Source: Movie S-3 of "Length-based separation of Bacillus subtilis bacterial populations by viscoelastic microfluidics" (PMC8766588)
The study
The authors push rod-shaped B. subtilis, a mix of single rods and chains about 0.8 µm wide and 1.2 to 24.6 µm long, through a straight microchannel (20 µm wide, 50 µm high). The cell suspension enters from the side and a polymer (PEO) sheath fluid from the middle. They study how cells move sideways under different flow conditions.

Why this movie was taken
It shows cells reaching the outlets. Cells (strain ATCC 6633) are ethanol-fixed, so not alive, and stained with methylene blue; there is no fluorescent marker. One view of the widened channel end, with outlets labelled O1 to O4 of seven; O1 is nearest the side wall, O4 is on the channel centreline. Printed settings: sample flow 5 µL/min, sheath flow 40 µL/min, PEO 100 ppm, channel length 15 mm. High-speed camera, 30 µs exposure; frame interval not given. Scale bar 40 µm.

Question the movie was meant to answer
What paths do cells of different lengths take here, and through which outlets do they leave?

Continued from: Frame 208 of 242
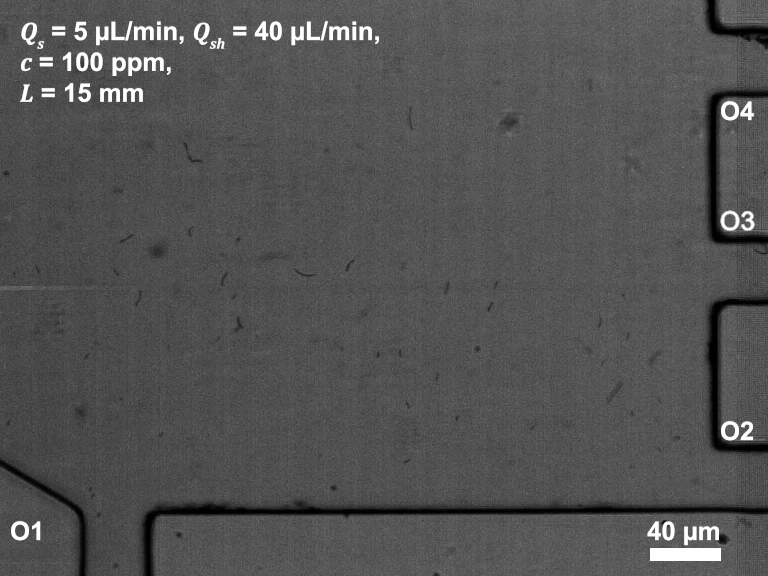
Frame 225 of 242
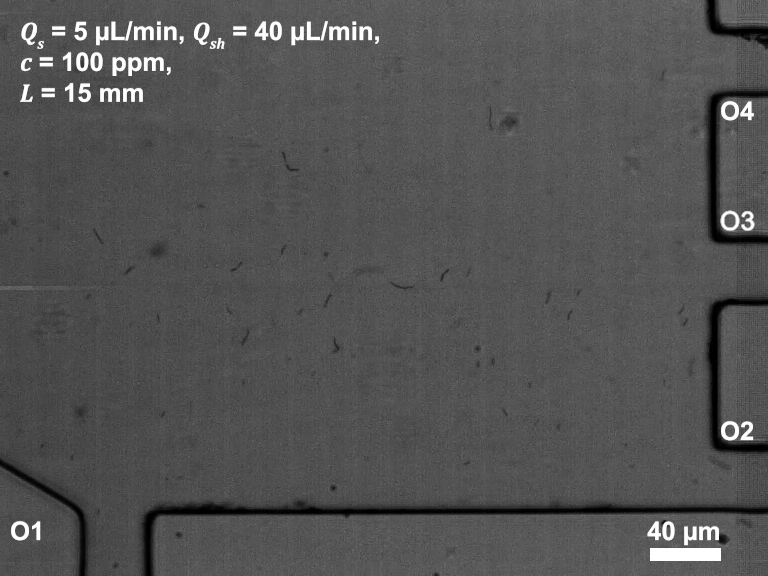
The converging flow draws a long cell into O2, further evidence that length does not fix the exit. A blurred rod about 13 µm long slides some 40 µm outward in front of the O2–O3 divider and turns through crosswise until its outer end leads. It speeds up at the O2 mouth, as expected where streamlines converge. The hooked chain has left the view through O3.

The inner long cells hold their lines while the spreading flow fans the others outward. The L-shaped chain advances about 55 µm but drifts only 5 µm; the faint long cell advances about 46 µm with no measurable drift. The straight rod and the V-shaped pair drift outward about 16 and 12 µm, and the pair stays joined.

A sharply focused, curved chain of about 12 µm remains nearly lengthwise and now lines up with O3. Sideways stretching alone would turn it crosswise, so shear at its depth or its fixed bend probably resists this.

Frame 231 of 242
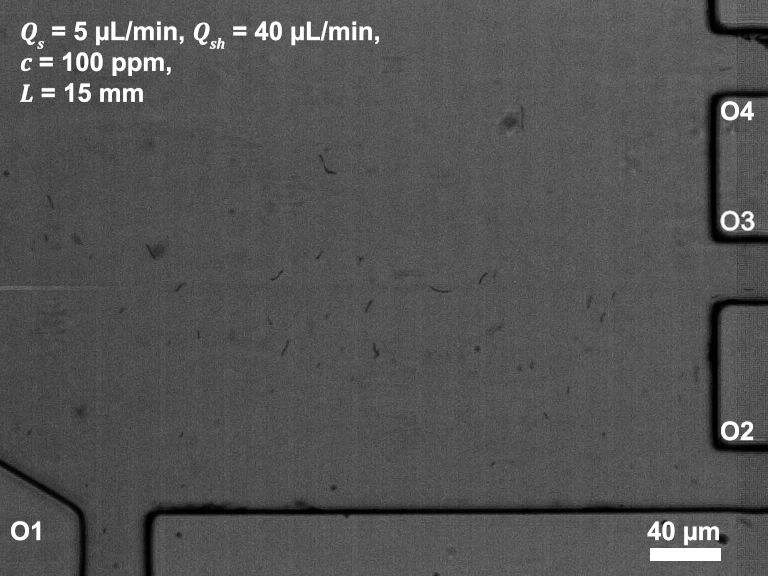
The converging flow takes short and intermediate cells into both inner outlets, so the length bias remains a matter of overlapping groups. A faint rod of about 6–7 µm, previously crosswise in front of O4, is now lengthwise inside it, having advanced about 35 µm. Two short rods near the O2–O3 divider appear to have slipped around its O3-side corner, one now lengthwise in O3.

The L-shaped chain advances about 21 µm with only about 2 µm of outward drift, but its bend looks gentler as the shorter arm foreshortens. Rolling probably explains this, as with the hook, though some flexing is possible. The curved 12 µm chain stays lengthwise, again resisting sideways stretching. The faint long cell advances about 18 µm past a fixed mark without deflection, so it probably travels at another depth.

Upstream, short and intermediate rods enter level with the O3–O4 divider; one farther along drifts about 8 µm outward, so their exits remain open.

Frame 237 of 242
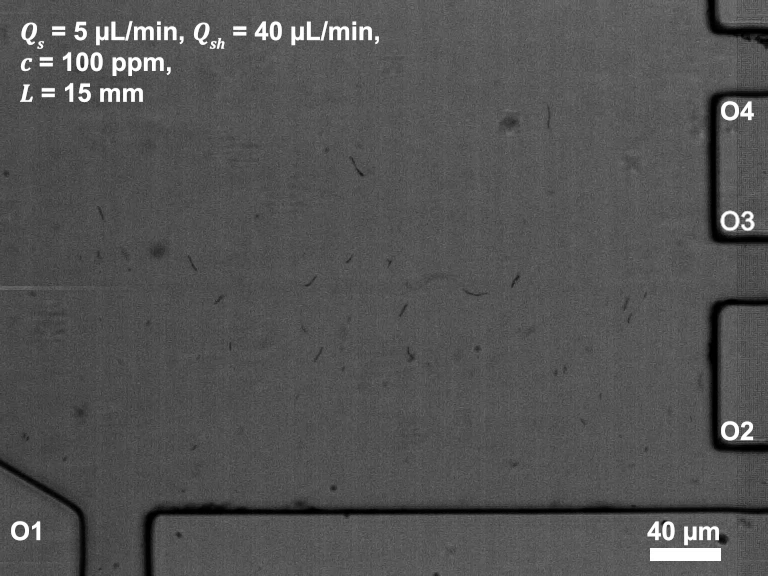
The spreading flow still fans newly arriving rods outward while the inner long cells hold their lines. A thin crosswise rod of about 8 µm near the entry advances about 29 µm and drifts about 6 µm outward, and another of about 9 µm, previously over a stuck mark, drifts about 7 µm. The L-shaped chain advances about 17 µm and the faint long cell about 15, with almost no drift. Both remain uncommitted between O3 and O4, the faint cell now clear of its fixed mark.

The L-shaped chain now looks like a gently bent rod. Rolling remains my preferred explanation, but its bend has not returned as the hook's did, so slow straightening by sideways stretching is possible too.

The curved 12 µm chain stays lengthwise for another 20 µm or so. Behind it, a blurred arc moves along, probably a long chain out of focus, so long cells also travel outside the focal plane and in the stream facing O3.

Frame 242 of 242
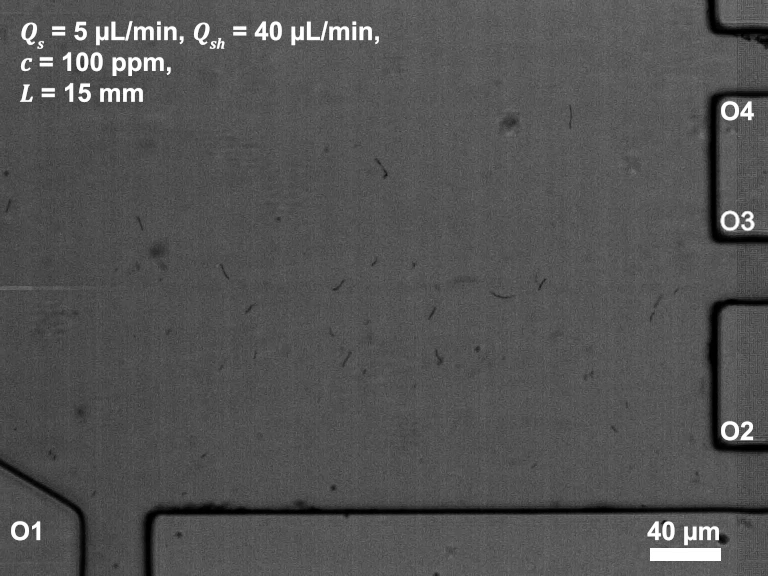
The spreading flow still sets where each rod goes, and the movie ends with the key inner long cells uncommitted. The L-shaped chain advances about 14 µm and the faint long cell about 13, with almost no drift, both facing the O3–O4 divider. The chain's outer end hooks again, so rolling now looks likelier than the straightening I allowed for. Nearer the entry, a thin rod of about 8 µm advances about 22 µm and fans outward about 6.

At the O3-side corner of the O2–O3 divider, the inner of two neighbouring short rods advances about 17 µm and the outer only about 13, as expected where flow is braked before the wall.

Overall, the longest chains tend to travel inward, toward O3 and O4, and short cells dominate nearer the side wall, but lengths overlap. That fits partial elastic migration upstream, which this view cannot show directly; here, cells mainly follow streamlines.

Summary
The flow carries ethanol-fixed B. subtilis passively: the preserved wall keeps rods and chains stiff while the expansion spreads them among the outlets. Any elastic inward migration by PEO must have occurred upstream, out of view. Times are frame numbers, because no interval is given. In mid-expansion, flow slows and stretches sideways, so many rods lie crosswise; near outlets it converges and turns them lengthwise. A roughly 17 µm rod or chain enters O3 (frames 1–6), while similar intermediate rods split around the O2–O3 divider (11), and one of about 15 µm creeps ever more slowly onto that divider's face (1–36). A 12 µm rod swings into O4 (30–42). Two bent chains enter well inward (70), keep their bends while apparently rolling (75–169), then part, the curved one into O4 (184–188) and the hooked one into O3 (205). A blurred 13 µm rod reaches O2 (225). An L-shaped chain and a faint long cell hold inner lines but remain uncommitted between O3 and O4 at the end (242).

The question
The movie answers it in part. Longer cells travel farther inward: among about 105 cells tracked to the front of the dividers, about four in five of those up to 4 µm were on streamlines for O2, while about three in four of those over 7 µm were on streamlines for O3 or O4 (rank correlation about −0.6 between length and distance from the centreline). Only short cells were seen entering O1 (208). The longest clear chains leave through O3 or O4 (6–11, 184–205). Lengths overlap strongly: rods of 10–13 µm leave through O2 as well as O3 (107, 169, 225), and rods of only 6–8 µm enter O4 (1–6, 54–58, 90–93, 231). Position on arrival relative to the dividing streamlines decides each exit. Most exits in that count are read from the streamline, lengths of faint or tilted cells are underestimated, and two key long cells never exited. A companion view of the channel end at the same settings (Movie S-1) shows long cells already nearer the midline, so the bias exists before this expansion. Without another flow condition, its elastic cause is inferred, not shown.

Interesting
1. Bent chains keep their bends across the expansion. The hook's arm shrinks to a dark tip and returns on the other side (96–113), and the L-shaped chain's end does the same (231–242). The bends may be set in the wall or at septa, with rolling changing the view; fairly confident, though flexing is possible. Test with three-dimensional imaging and septum labelling, comparing live, fixed and lysozyme-weakened chains.

2. A 13 µm rod overtakes a separate short rod, briefly forming a Y (55–86), while a V-shaped pair folds but stays joined (178–242). The overtaking pair probably lay at different depths, so depth as well as lateral position may vary with length; the V may be linked by an uncut septum or by adhesion. Confident about the overtaking, low confidence about the V. Test with depth-resolved tracking, and with membrane dye and autolysin mutants such as lytF under known extension rates.

3. A curved 12 µm chain stays nearly lengthwise among crosswise rods (169–242), and a blurred long arc behind it does too. Shape or depth may resist turning, so curvature as well as length could affect migration. Moderately sure of the orientation, unsure of the cause. Test by tracking depth, curvature and position along the channel for length-matched straight and curved cells.

